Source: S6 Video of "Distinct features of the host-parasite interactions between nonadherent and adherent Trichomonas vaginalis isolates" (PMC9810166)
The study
The authors compare two isolates of this flagellated parasite, T1 (classed as nonadherent) and TH17 (classed as adherent), in culture with human vaginal epithelial cells (hVECs, line VK2/E6E7). They use binding assays, electron microscopy and live imaging to examine binding, shape, motility and the cytoskeleton.

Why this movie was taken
It is part of the live imaging of parasite behaviour with host cells. Untreated TH17 trophozoites are co-cultured with hVECs. Single panel: grey is transmitted light (DIC); blue is most likely Hoechst 33342, a DNA dye that the related figure says was used to label the trophozoites. Trophozoites have flagella and a microtubule-based axostyle; no structure is labelled in the frames. The printed clock runs from 0 to 120 s over 61 frames, about 2 s per frame if evenly spaced; the paper instead states one frame per 30 s, so the true interval is uncertain. Scale bar 5 µm.

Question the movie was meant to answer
How do TH17 trophozoites behave near host cells, and what contacts, if any, do they make with host cells or with each other?

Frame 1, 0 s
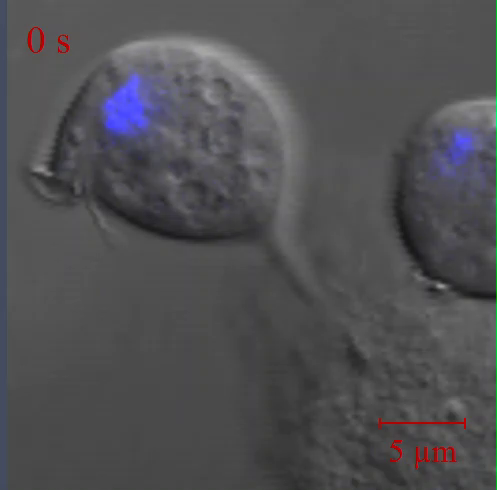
Two *Trichomonas vaginalis* trophozoites sit beside a vaginal epithelial cell, the granular, unlabelled cell beneath them. In this parasite generally, four free anterior flagella and a recurrent one along an undulating membrane drive swimming, while the axostyle, a microtubule rod, runs from near the anterior nucleus and usually projects at the rear. Adherent isolates, TH17 included, can exchange the flagellate shape for a flattened, amoeboid one after contact with a surface or host cells, a change blocked when actin assembly is inhibited (PMC10434240). The experiment asks whether TH17 cells make such contacts here, with the host or with each other.

At the start, both trophozoites are rounded rather than spread. The more completely visible one is about 13 µm across and full of vesicles or vacuoles. Its DNA label, probably the nucleus, lies off-centre on the same side as fine filaments that are probably flagella, suggesting that this is its anterior. From the opposite side it sends a tapering extension, roughly 1 µm thick and so probably filled with cytoplasm, to the epithelial cell's margin. This could be a posterior, axostyle-supported projection or a drawn-out tail of the cell body; one frame cannot distinguish these, or prove attachment rather than overlap. The second parasite lies over or beside the host cell, with several micrometres separating the two parasite bodies and no visible bridge between them.

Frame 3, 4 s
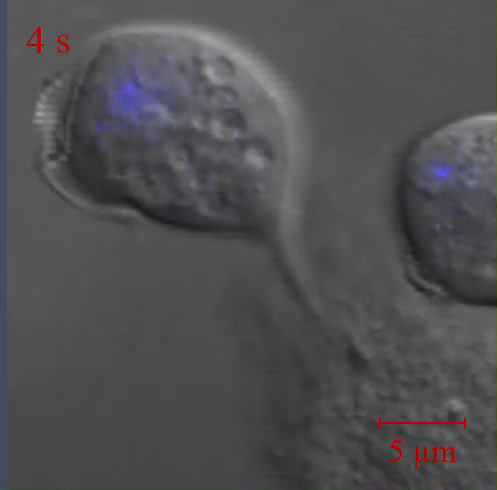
The first parasite is beating its flagella without swimming off, as though held at its rear. Its filaments, bunched beside the front at 0 s, now sweep in an arc around the anterior face; the comb-like edge there is probably a flagellum moving faster than the scan. If so, it moves appreciably within a single frame, and frames 2 s apart by the clock sample the stroke too sparsely to give its rate.

The body rocks by less than a micrometre and its front narrows, while vacuoles shift relative to one another, consistent with some rolling or cytoplasmic flow. The tapering extension still meets the same part of the epithelial cell's margin, which favours anchorage over chance overlap, though two more frames cannot prove it. The nuclear DNA signal weakens, more likely through tilt out of focus or bleaching than DNA loss, and a small, separate DNA-dye spot appears near the front, as a turning cell would reveal.

The second parasite also shifts or turns, its label moving about 1.5 µm, with filaments along its near edge. The two parasites remain apart.

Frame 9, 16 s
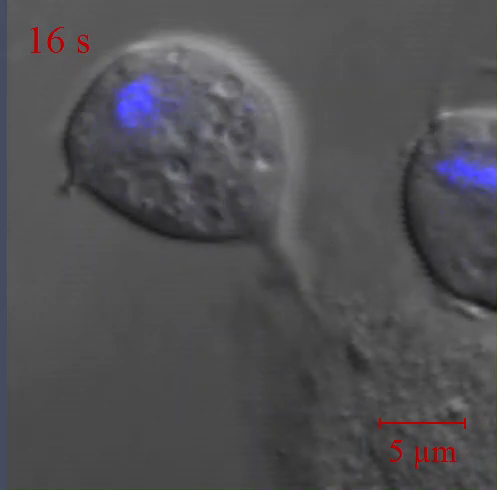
The first parasite keeps beating and turning while its rear extension still reaches the same part of the epithelial cell's margin, now through 16 s, strengthening the case for a flexible tether. Its flagella change position in every frame to 12 s, yet the body makes no net progress. By 14 s they have largely left the focal plane, a small point marks the front edge, and the extension's base looks kinked. The nuclear DNA signal returns bright and compact at the same time, so the cell has probably rolled, and the earlier dimming was tilt rather than bleaching.

The second parasite turns earlier, between 6 and 8 s: its DNA spot becomes a broad band and the filaments along its lower edge disappear. That is too abrupt for nuclear growth or division, and the staggered timing and steady host texture argue against refocusing. Thin filaments, probably flagella, later emerge at its upper corner. Neither parasite visibly flattens onto the host, and they do not touch each other.

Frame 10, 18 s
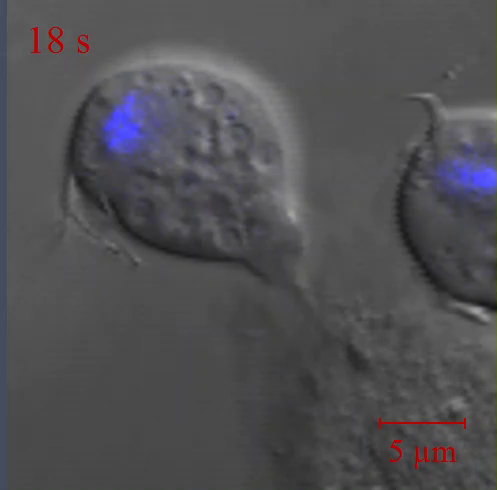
The first parasite settles back toward the epithelial cell as its link shortens: the body moves roughly 1 µm hostward, and the narrow visible part of the extension falls from about 5 to 2-3 µm while its far end still meets the same part of the host margin. The extension's base widens into a blunt cone, so membrane and cytoplasm are probably being taken up between body and tether. A deformable tether fits this better than a rigid axostyle tip alone, although an axostyle could lie inside the cone. Elastic recoil, actin-driven contraction or a changed flagellar pull could each cause the shortening, and tilt may exaggerate it.

Its flagella reappear, swept back from the front along one flank, while the nucleus and vacuoles shift, indicating that the body also turns. The second parasite shows a hooked projection at its upper corner, probably flagella or a membrane extension, pointing into open medium. The parasites still do not touch.

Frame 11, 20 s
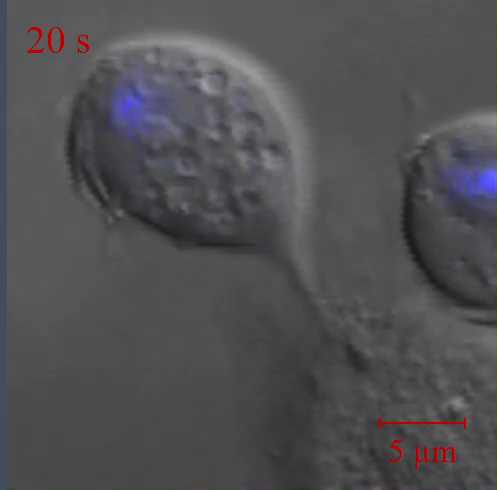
The first parasite pulls back out from the epithelial cell, reversing the approach at 18 s. Its body and nucleus move together about 1 µm away from the host, and the blunt cone at its rear draws out into a longer, smoother taper whose far end still meets the same part of the host margin. The approach was therefore a brief swing on the link, not the start of sustained retraction onto the host. Such quick reversal suits a compliant tether loaded by changing flagellar pull; actin contraction followed by relaxation is possible but less needed.

The flagella now lie close along the front flank, the vacuoles are rearranged and sharper, and the DNA signal dims again, so the body has probably rolled too. The angular, flattened lower edge may partly reflect movement during the scan.

The second parasite's hook has vanished, leaving only a faint trace, which favours a beating flagellum over a stable membrane extension. The parasites remain apart.

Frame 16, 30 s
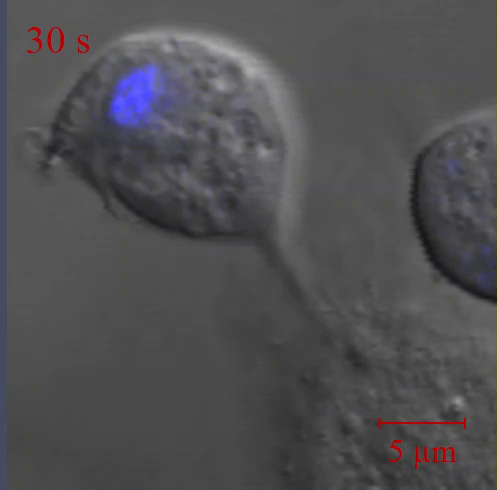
The first parasite rolls again while still anchored, and its link to the epithelial cell lengthens. The narrow link grows from about 5 to 6 µm by 22 s, then roughly holds, and its far end keeps the same host contact, supporting a compliant tether under flagellar pull. The flagella loop around a broad front at 22-24 s. By 26 s the front has narrowed, the flagella gather near its tip, the DNA signal is bright and compact, and the large vacuoles are less distinct. This coordinated change fits rotation better than nuclear change, although the front may also deform. A pale streak pointing rearward at 26-28 s could be the axostyle, but it is unlabelled.

A rounded, strongly out-of-focus body, probably another trophozoite swimming above or below this plane, drifts through the open medium beside the host at 22-26 s and has left by 28 s. At 24 s its halo is about 12 µm across, the size of a parasite; it shows no visible contact with the anchored cell.

The second parasite appears to extend a long, thin, bending filament into the gap at 22-26 s. It has faded by 28 s, so it is probably a flagellum rather than a stable bridge, and it makes no visible contact with the first parasite. Its compact DNA signal gives way to faint specks between 28 and 30 s, probably as the nucleus turns out of focus.

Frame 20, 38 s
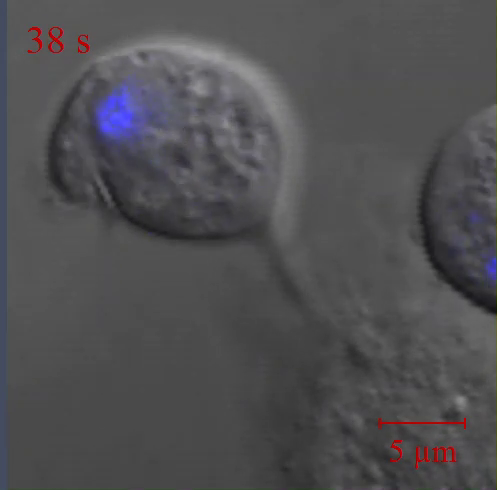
The first parasite makes another quick swing on its link to the epithelial cell and stays anchored. At 32 s its rear draws into a blunt cone and the narrow link shortens by 1-2 µm. By 34 s the body has pulled back out and the link has lengthened again, its far end still at the same host margin. Repeated recoil suits a compliant tether under changing flagellar pull. The flagella fan across the front at 34 s. By 38 s the front shows a lobe set off by a groove holding fine paired lines, probably flagella or the undulating membrane's edge rolled into view rather than a new pseudopod.

The second parasite carries a tapered spike, faint at 32 s and sharp at 34 s, when it is nearly 6 µm long. At 36 s its base has merged with the cell body and moved about 2 µm toward the edge of view, where the tip is cut off, so by 38 s the spike may have been carried out of sight rather than withdrawn. DNA signal appears toward the opposite end, which suggests a posterior, axostyle-supported tip on a turning cell; the earlier attribution of its upper-corner projections to flagella is therefore less secure. The spike nearly matches the first parasite's link in length and taper, so that link may also be a posterior projection, here fixed to the host. It touches neither the other parasite nor, visibly, the host.

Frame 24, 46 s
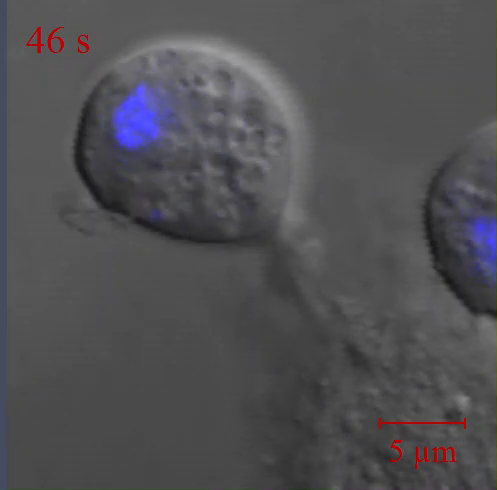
The first parasite's front is drawn into a beak and then released, while its rear link thickens. The lobe and groove of 38 s are gone by 40 s, favouring flagella or undulating membrane rolling through view over a new pseudopod. By 44 s flagella emerge from the beak's tip, so their pull is probably deforming the flexible anterior. At 46 s the front is round, the flagella form a loose loop below it, and the nucleus has shifted about 0.5-1 µm toward the host.

The link's base widens from 42 s, before that recoil, into a broad cone with pale granular material alongside. Lost flagellar pull therefore cannot explain all of it; rolling, cytoplasmic inflow or actin contraction may contribute. The host contact persists.

A small DNA-dye spot, separate from the nucleus, lies near the lower flank from 40 s. It may be the one seen near the front at 2-6 s brought back by rolling, and could be ingested DNA or a microbe.

The second parasite's nucleus turns further into view; the parasites remain apart.

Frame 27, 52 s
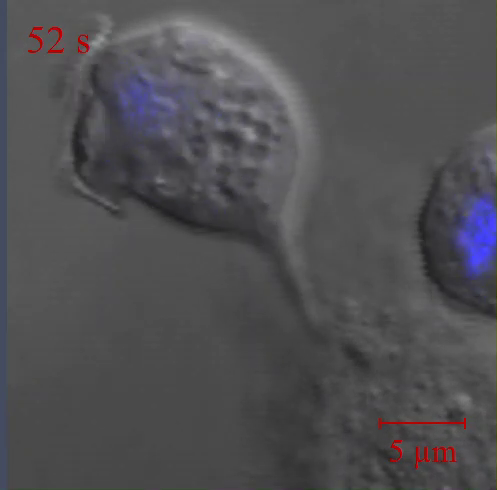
The first parasite pulls away from the epithelial cell again, drawing its thickened link back into a long, slender tether. By 48 s the broad base seen at 46 s has narrowed. The narrow part then lengthens from about 4-5 to 6-7 µm by 52 s as the body and nucleus move roughly 1 µm outward, while the far end keeps its place on the host margin. The thickening was therefore reversible, not the start of sustained spreading or retraction onto the host. Flagellar pull on a compliant tether still explains this best, though the force itself is not visible.

The flagella sweep from the lower flank at 48 s to across the front at 52 s. There the front becomes squared, with a pale recess behind its rim, probably a membrane fold or the undulating membrane turned into view. The nuclear signal dims abruptly in that last step, suggesting another roll; the small DNA-dye spot fades from 50 s.

The second parasite's nucleus comes further into view, and the parasites remain apart.

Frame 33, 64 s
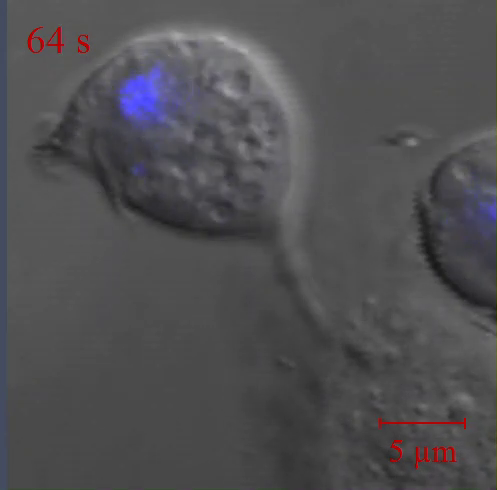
The first parasite stays tethered through a quieter spell, then turns abruptly. After the squared front rounds up by 56 s, the body holds a broad outline until 62 s with its nucleus faint, while flagella change position along the front rim. The link stays about 6 µm long, so continued beating need not produce large recoil.

By 64 s the front is a beak with flagella bunched at its tip, the nucleus is bright and compact, and the small DNA-dye spot has returned. This closely repeats the 44 s view, favouring rolling between recurring orientations plus flagellar pull on a soft anterior. The spot probably turns with the cell, inside it or stuck to its surface.

The second parasite's nuclear signal narrows to a band by 58 s, then dims at 64 s as a comb-like strip separates from its near edge, probably a fast-beating flagellum or the undulating membrane. Simultaneous nuclear changes could include a slight focus shift, but not the new beak. A speck in the gap, perhaps a flagellar tip or debris, bridges nothing.

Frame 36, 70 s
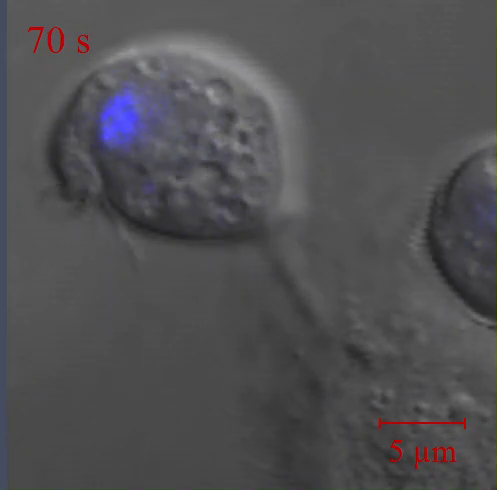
The tethered parasite releases its beak, rolls, and folds its front downward without losing its hold on the epithelial cell. By 66 s the beak has rounded up, again behaving like a soft anterior freed from flagellar pull. At 68 s the nucleus dims while the small DNA-dye spot stays visible, so tilt explains the dimming better than a general focus change.

By 70 s the nucleus is bright again and almost 2 µm from its 64 s position, while the spot has moved the other way along the body, as rotation would produce. A front lobe and groove resembling those at 38 s return, with flagella emerging beneath; this favours a recurring anterior fold or undulating membrane over a new pseudopod.

The link kinks and swells near its base at 66-68 s, then straightens, keeping its host contact. The abrupt shoulder at 70 s may reflect movement during scanning.

The second parasite's fringed edge persists, probably from rapid flagellar or membrane beating. The speck is gone by 66 s, and the parasites remain apart.

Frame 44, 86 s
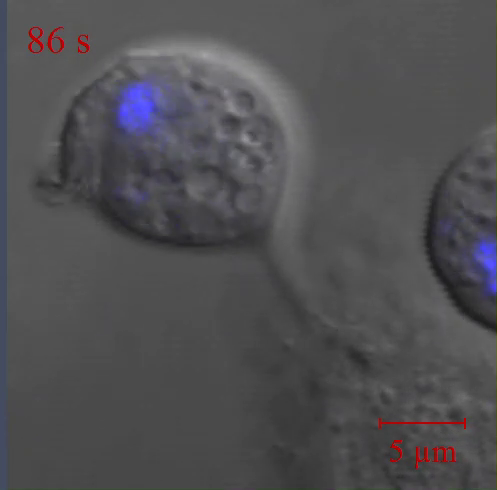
The first parasite keeps working its flagella against a link that now barely changes length, so it cycles through front shapes without getting away. The lobe and groove of 70 s last through 72 s. By 78 s the front is a beak with flagella at its tip, and at 80 s it is rounder with flagella lying along the rim. By 86 s a squared front and pale fold have returned. This recurrence again favours a soft anterior and rolling over pseudopod growth. The link stays near 6 µm and keeps its host contact; its 70 s shoulder is gone by 72 s, supporting scan-time motion.

The second parasite throws a comb-like strip several micrometres into the medium at 80 s, probably a fast-beating flagellum, as its near edge shifts about 1 µm toward the first parasite. By 82 s the strip is gone, and by 84 s a bright nucleus has appeared lower in the body, so the cell has probably turned. The first parasite's nucleus also brightens after dimming at 78-82 s, and host granules change sharpness, so a slight focus shift may contribute. Neither parasite spreads on the host or touches the other.

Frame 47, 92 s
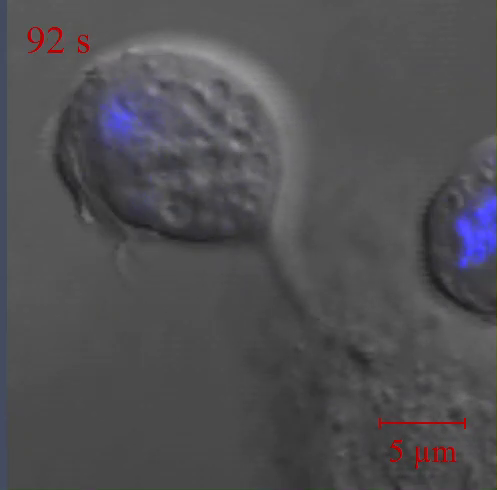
The second parasite now makes the larger movement, turning beside the epithelial cell without swimming away. From 86 to 92 s its nucleus comes further into view and ends about 1-2 µm inward and upward, while a small, fainter DNA-dye spot near its edge travels upward from 86 to 90 s and is lost by 92 s. Because the two signals move together, whole-cell rotation explains this better than nuclear growth or a focus change alone. No flagellar fringe stands off its near edge in this interval; the fine sawtooth on that edge is a constant scanning pattern, not shaking of the body. The spot resembles the one in the first parasite, so both may carry ingested DNA or microbes.

The first parasite draws its front to a blunt point at 88 s, then rounds up, and by 92 s its flagella sweep back beneath it. Its nucleus dims and shifts about 1 µm forward, but the link stays near 6 µm on the same host margin, so the tether tolerates another stroke-and-roll cycle. The parasites remain apart.

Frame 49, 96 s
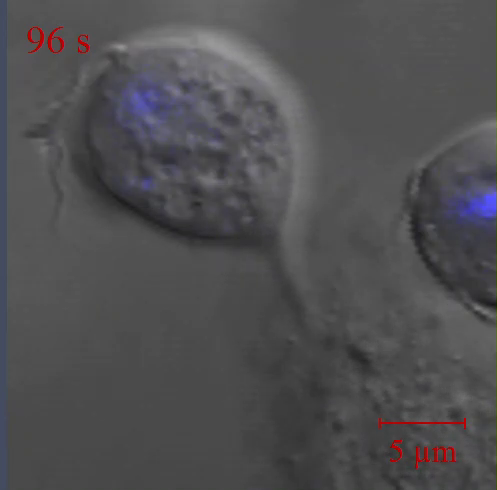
The first parasite swings its flagella off its flank into open medium, and its body pivots on the tether. At 92 s they lie along the front. By 94 s they have gathered into a bundle, and by 96 s they arch several micrometres clear of the cell from a small knob beside the nucleus. That knob is probably near the flagellar insertion, which supports this end being anterior. The body shifts roughly 0.5-1 µm sideways, toward the second parasite, so the link steepens and shortens by about half a micrometre at most, while its far end holds the same host margin. A changed flagellar stroke can explain this swing, which is less clearly a recoil than those at 18 or 46 s. The nucleus moves the other way from the host, the vacuoles rearrange and the small DNA-dye spot sharpens, so the cell has also rolled.

The second parasite keeps turning: its broad nuclear signal becomes compact and moves upward, while a bright ridge appears along its near edge, probably a flagellum or the undulating membrane. Its outline bulges less than 1 µm into the gap, without reaching the first parasite.

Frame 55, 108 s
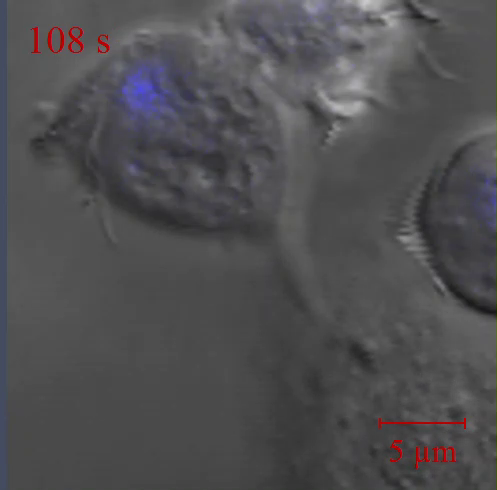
A third trophozoite swims in and meets or passes over the tethered parasite, the first possible parasite-to-parasite contact in focus in this movie. Only its edge shows beside the tethered cell's front at 106 s. By 108 s its granular, faintly DNA-labelled body overlaps the opposite upper flank, with flagella splayed into the medium. Its visible part has shifted about 10 µm in one clock step, so it is probably swimming freely, unlike its anchored neighbour. Traffic around the anchored cell began earlier: at 98 s a large, out-of-focus body, probably another swimming parasite, lies beside its front for one frame.

The two outlines merge where they overlap, which could mean membranes pressed together or one cell lying above the other; adhesion cannot be judged from one frame. The tethered parasite's front is drawn to a point at 108 s, perhaps pushed by the newcomer, although similar beaks formed without a neighbour. Until then its flagella cycled along the front with little body movement, and its link still holds the same host margin, so the encounter has not dislodged it.

The second parasite's fringe flattens at 104 s, then returns, consistent with intermittent beating or turning. It stays apart.

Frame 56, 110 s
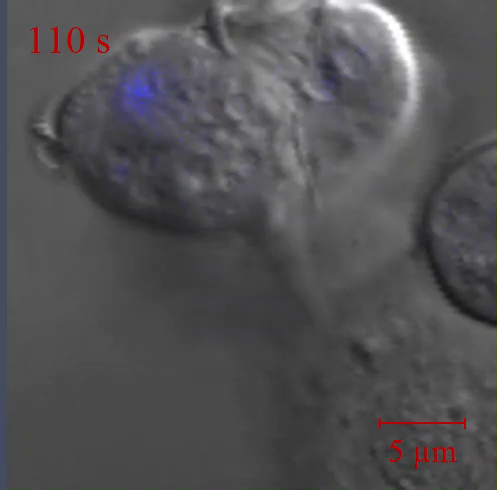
The third parasite stays with the tethered one and settles deeper alongside it, so this is now more than a glimpsed fly-by, though two frames cannot show adhesion. Its visible lower edge moves roughly 4 µm hostward into the space beside the tether. The flagella splayed toward open medium at 108 s are replaced by a smooth, rounded margin, so the newcomer has probably turned as it arrived. Fine paired lines now run along the junction toward the tether's base. They could be trapped flagella, an undulating membrane or folded membrane of either cell, and a dark rod at the upper junction is equally unassigned.

The tethered parasite's front rounds up with its flagella bunched at the tip, although the overlap has grown, which weakens the idea that the newcomer pushed out the beak. Its nucleus barely moves, and the link still reaches the host margin, although its base is partly hidden.

The second parasite's fringe disappears and its nuclear signal fades, consistent with another turn and a pause in beating. It remains separate.

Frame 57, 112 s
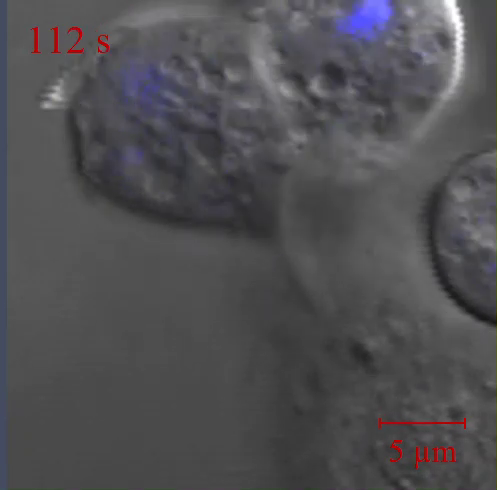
The third parasite turns while staying against the tethered one. Its compact, bright nucleus and sharp vacuoles come into view, and its outer edge shifts about 2.5 µm away from its neighbour, yet its near border still lies along the tethered cell's flank. A distinct curved border now separates the two bodies, so the merged outlines at 108 s reflected overlap rather than continuity; brief pressing and adhesion remain indistinguishable. The paired lines and dark rod are gone, favouring moving flagella or membrane folds over a stable bridge.

The tethered parasite's front retreats about 0.6 µm, its nucleus dims, and its flagella become a comb-like patch higher on the front, suggesting continued beating with a slight roll. The link changes from a pale band to a thin, bowed line that still reaches the host margin. It has probably been bent or turned, but its upper end now meets the overlap, so which parasite owns that part is uncertain.

The second parasite's granules sharpen and faint DNA-dye specks appear, consistent with turning; it remains apart.

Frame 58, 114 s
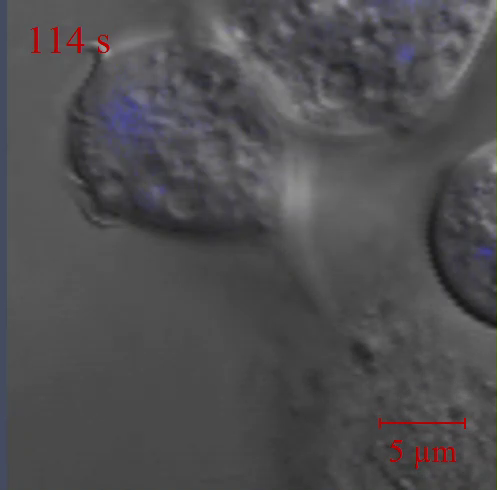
The third parasite backs partly away from the tethered one, which keeps its hold on the epithelial cell. The newcomer's outer side moves about 1.5 µm farther out, and its lower side, blurred over the tether at 112 s, becomes a smooth, rounded margin clear of most of it. A pale strip now lies between the two bodies, so the overlap is shrinking. This quick loosening favours a passing encounter over firm adhesion, although the flanks may still touch along that strip. Its bright nucleus gives way to faint signal and a small DNA-dye spot, so it has probably also turned.

The tethered parasite rolls: its nucleus and small spot each shift about 2 µm toward its lower flank but diverge along its length, the nucleus forward and the spot rearward, while the body's lower edge drops only about 0.6 µm. Flagella loop below a flattened front, and a short point, probably a flagellum or membrane fold, stands at the upper corner. Its link is again a broad pale band beside its rear, tapering to the same host margin. This makes it likelier the tethered cell's own, though its upper end still nears the newcomer.

The second parasite remains apart.

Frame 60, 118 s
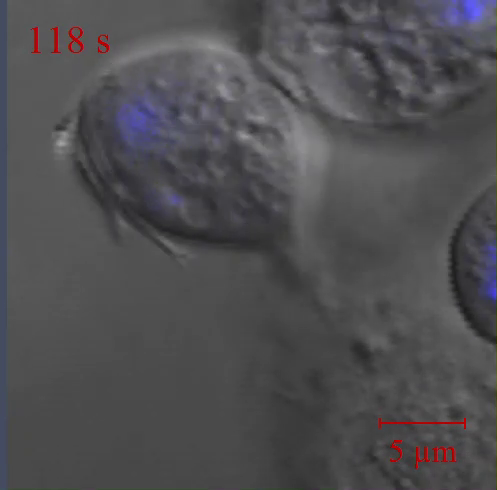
The tethered parasite sinks back on its link while the third parasite still lies against it, so the encounter outlasts the loosening seen at 114 s. Its body and nucleus shift about 0.7 µm hostward, and the link's base spreads into a pale cone against its rear. The host granules stay put, so this is cell movement. Its flagella form a comb-like patch at 116 s, then by 118 s sweep back as separate filaments along the lower front, another stroke change that could relax the pull. The point at its upper corner has gone, so it was a transient flagellum or fold.

The third parasite's outer body shifts away and its nucleus is back in view from 116 s, yet fine paired lines replace the pale strip along a shorter junction. Similar lines at 110 s vanished, favouring flagella or membrane folds between the cells over a stable bridge. My passing-encounter reading is therefore less secure, though about 10 s of apposition, which could still include one cell lying over the other, does not prove adhesion.

The second parasite moves about 1 µm farther off, its nucleus turning into view.

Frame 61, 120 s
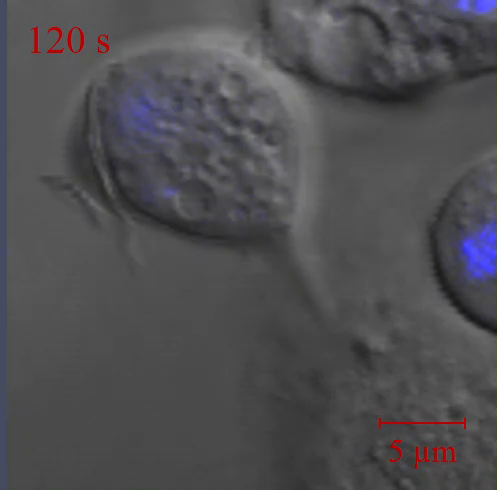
The third parasite pulls back from the tethered one, and the contact shrinks to a corner or is lost. Its lower edge retreats about 1.3 µm, a dark, rounded border replaces the junction, and a pale gap opens where the paired lines lay. Those lines were therefore probably flagella or membrane folds, not a bridge, and a roughly 12 s passing encounter again looks likelier than firm adhesion, though the movie ends before full separation.

The tethered parasite recoils outward about 0.5 µm. The cone at its rear draws back into a slender taper, still on the same host margin and clearly separate from the newcomer, so the link is almost certainly its own. Paired lines and a front lobe return as free flagella splay below, another stroke-and-roll cycle.

The second parasite reverses its 118 s shift by about 1 µm as its nucleus turns into view. Over the clock's 120 s, one parasite keeps a lasting, flexible host link, without visible amoeboid spreading.

